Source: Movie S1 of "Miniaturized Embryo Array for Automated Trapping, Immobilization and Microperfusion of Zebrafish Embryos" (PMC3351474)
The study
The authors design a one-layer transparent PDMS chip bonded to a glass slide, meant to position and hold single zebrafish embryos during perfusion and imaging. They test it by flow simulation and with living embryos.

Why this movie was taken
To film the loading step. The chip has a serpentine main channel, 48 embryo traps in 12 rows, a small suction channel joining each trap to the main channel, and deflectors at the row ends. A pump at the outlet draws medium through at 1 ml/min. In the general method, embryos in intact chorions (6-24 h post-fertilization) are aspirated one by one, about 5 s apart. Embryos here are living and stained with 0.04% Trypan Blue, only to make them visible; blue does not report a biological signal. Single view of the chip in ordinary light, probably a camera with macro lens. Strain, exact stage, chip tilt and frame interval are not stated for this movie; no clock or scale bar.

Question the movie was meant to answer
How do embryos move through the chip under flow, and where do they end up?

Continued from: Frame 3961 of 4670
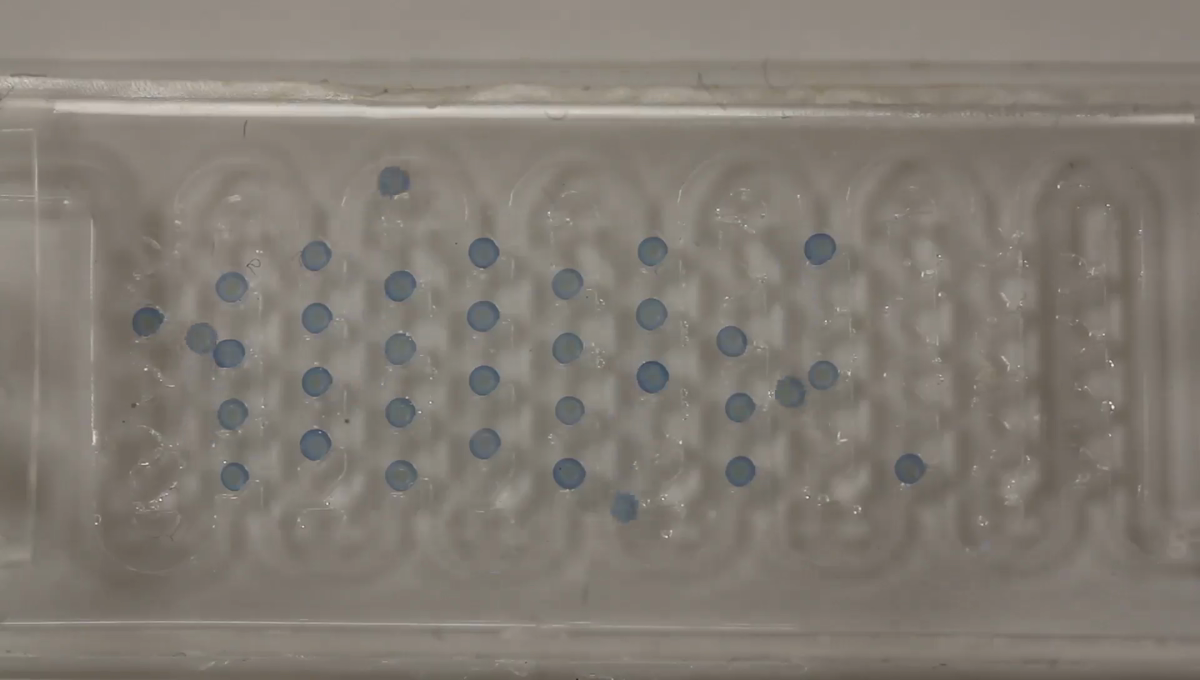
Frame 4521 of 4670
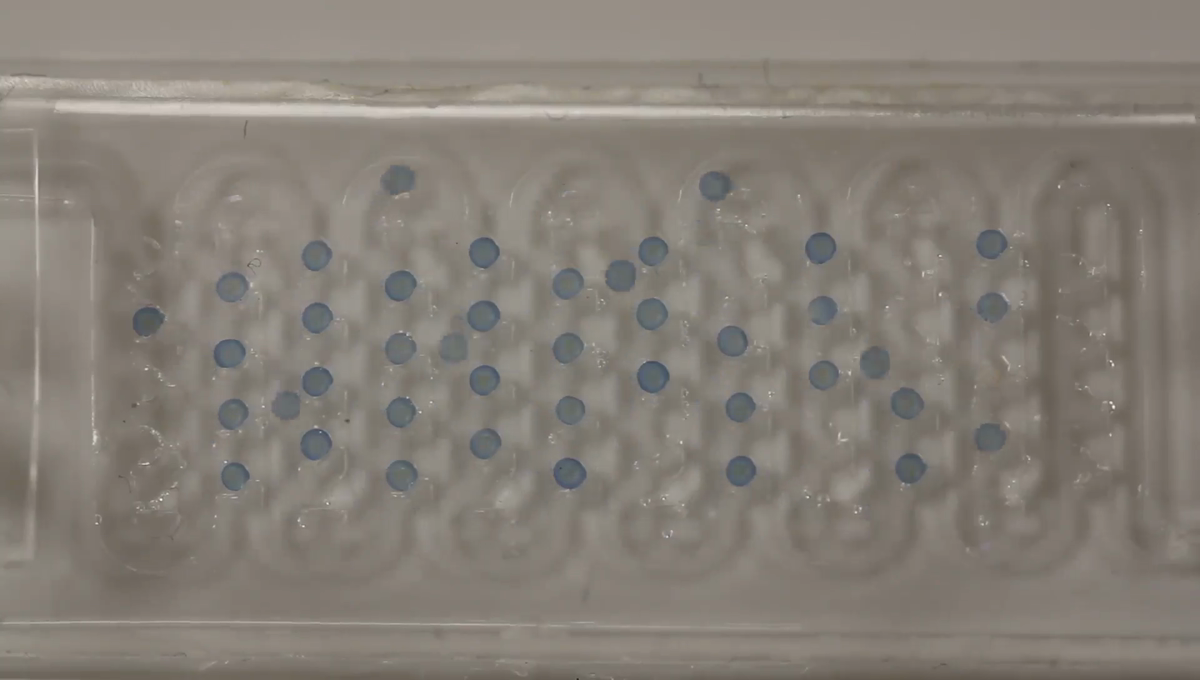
Loading has reached the tenth row and still leaves gaps behind. The eighth row's third embryo stays put, confirming its hold, and two of the free embryos settle into the eighth row's and ninth row's second traps. Later arrivals seat in the tenth row's first and second traps, and the newest skips the third and now sits in line with the fourth. That makes about 35 held, the last needing confirmation.

At least five more embryos miss the sixth row's last trap, strengthening the case for weak suction there. The last traps of the seventh and eighth rows also keep missing, so a weaker pull before bends regains support. It is not a strict rule, because the tenth row's last trap apparently caught the first embryo to reach it.

Supply briefly quickened, and six embryos are in transit, though none is now in the entry row. Most still pass the first loading row more slowly than later rows. Held chorions stay seated and round despite closely passing traffic.

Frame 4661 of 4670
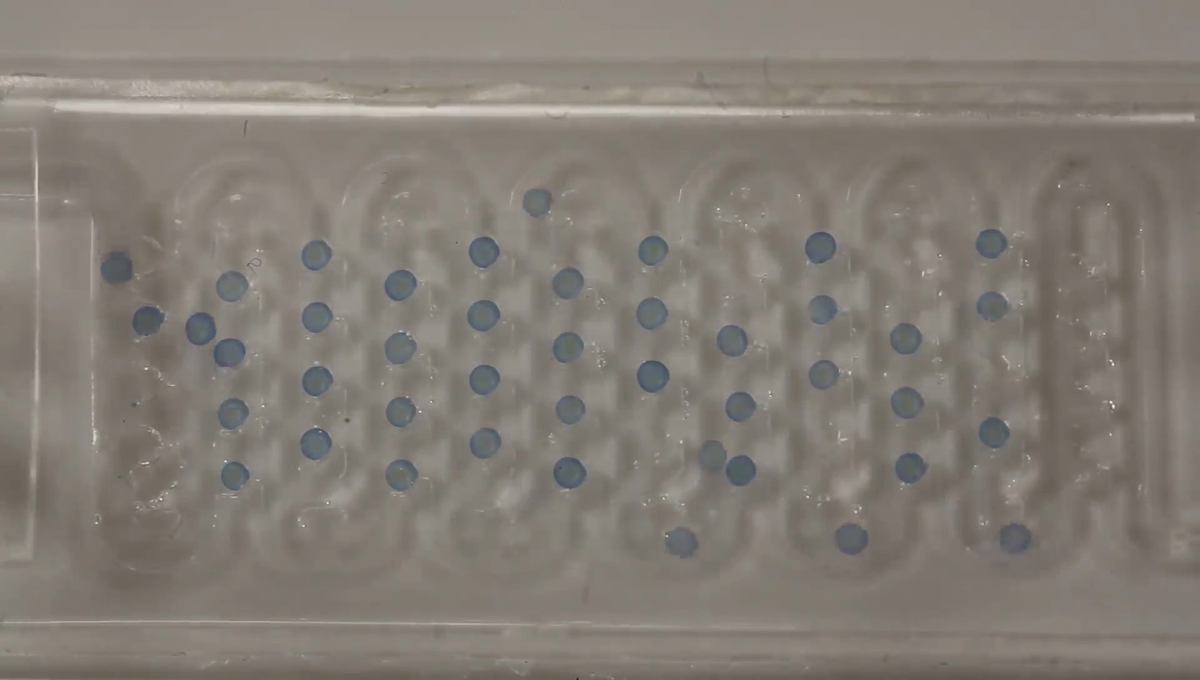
Near the end of the movie, capture has become rare and most embryos are passing through. Only one newcomer seats: the embryo travelling the ninth row shifts sideways into its third trap. The tenth row's last embryo holds as another passes, bringing the total to 36 of 48. All embryos visible earlier are still on the chip, so none was lost over this interval.

Three more embryos miss the sixth row's last trap. Ahead of them, the leader passes every vacancy it meets, at the ends of the eighth and ninth rows and in the tenth row's third trap, and is entering the final row. The sixth to ninth rows now each lack only their last occupant, which favours a weak pull before bends: the main-channel path bypassing that trap is probably shortest, leaving little pressure to drive suction.

Seven embryos remain free. The newest has just come down the entry row toward its lone occupant; the one before it crawls past the first loading row at about half the later pace or less. Held chorions stay seated and visibly round, showing mechanical tolerance but not survival.

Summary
Drag carries living zebrafish embryos passively, each enclosed in its chorion, through the serpentine, and local suction probably draws them sideways into traps. A seated chorion appears to plug its outlet, so later embryos pass on. The chip is empty at frames 1 and 91. By 681 the first embryos have settled in the row after the entry row ("first loading row"), which holds four by 1111. At 1271 the seventh embryo shows the key sideways step. Three loading rows are full by 1781 and a fourth by 2331. By 2771 about 20 embryos are held, including the only one the entry row ever caught, and two others have briefly jammed against a seated chorion and freed themselves. Five rows are full by 3371 (24 held). Loading then reaches the tenth loading row with more gaps. At 4661, 36 of 48 traps are occupied and seven embryos are still travelling, one entering the final row. No seated embryo was seen to leave, and chorions looked round throughout. Frame interval is unknown, so these times are frame numbers.

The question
The movie answers it partly. It clearly shows where embryos go: along the serpentine, past occupied traps, and into single traps, mostly nearest-first but with skips (681, 1271, 1781, 2771). Sideways capture is clearest at 1271, 1491 and 1591, and late filling of a skipped gap at 2331 and 2771. Frame 4661 shows one embryo per occupied trap, but loading is unfinished: 12 traps are empty, three in the entry row, five in the sixth to tenth loading rows and four in the last. The medium itself is invisible, but embryo speed reports it indirectly: from the second loading row on, passing a row takes a median of 21 frames with no open trap, 25 with one, 27 with two, and 40 and 54 in the two cases with three. Open traps therefore very probably divert medium and plugged ones return it. Tilt, gravity and wall contact may still contribute to the final capture step. Survival and development are not tested.

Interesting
1. Plugging restores the main stream. The fifth row took over 50 frames to pass with three traps open and about 21 once full, and the first loading row's median fell from 66 to 46 after one entry-row trap was plugged, while the rows between did not change. Simulated single-cell traps behave the same way (PMC4661846). Held embryos may then get less through-flow than the main stream supplies, affecting oxygen and drug exposure. The plugging is well supported; the exposure effect is a guess. Dye washout and oxygen sensing around seated chorions would test it.

2. Capture varies by place. The entry row caught one embryo, and the sixth to ninth loading rows each lack only the last occupant before the bend; those traps were passed about 16, 11, 8 and 4 times without a capture. Weak suction where the bypass is shortest is likely, although embryo path, density or chorion friction may contribute. The first five rows did fill their last traps, so the rule is not strict. Tracer beads, plus reloading the same embryos and comparing them with matched inert spheres, would separate chip from embryo effects.

3. Many stained chorions show a paler centre. The dye may stay mainly in the chorion or surrounding fluid while the embryo and yolk exclude it, but a stained shell alone would also look darker at its rim. Confidence is low. Dechorionating after staining, high-magnification imaging and killed controls would test this; raising unloaded embryos alongside recovered ones would test survival.

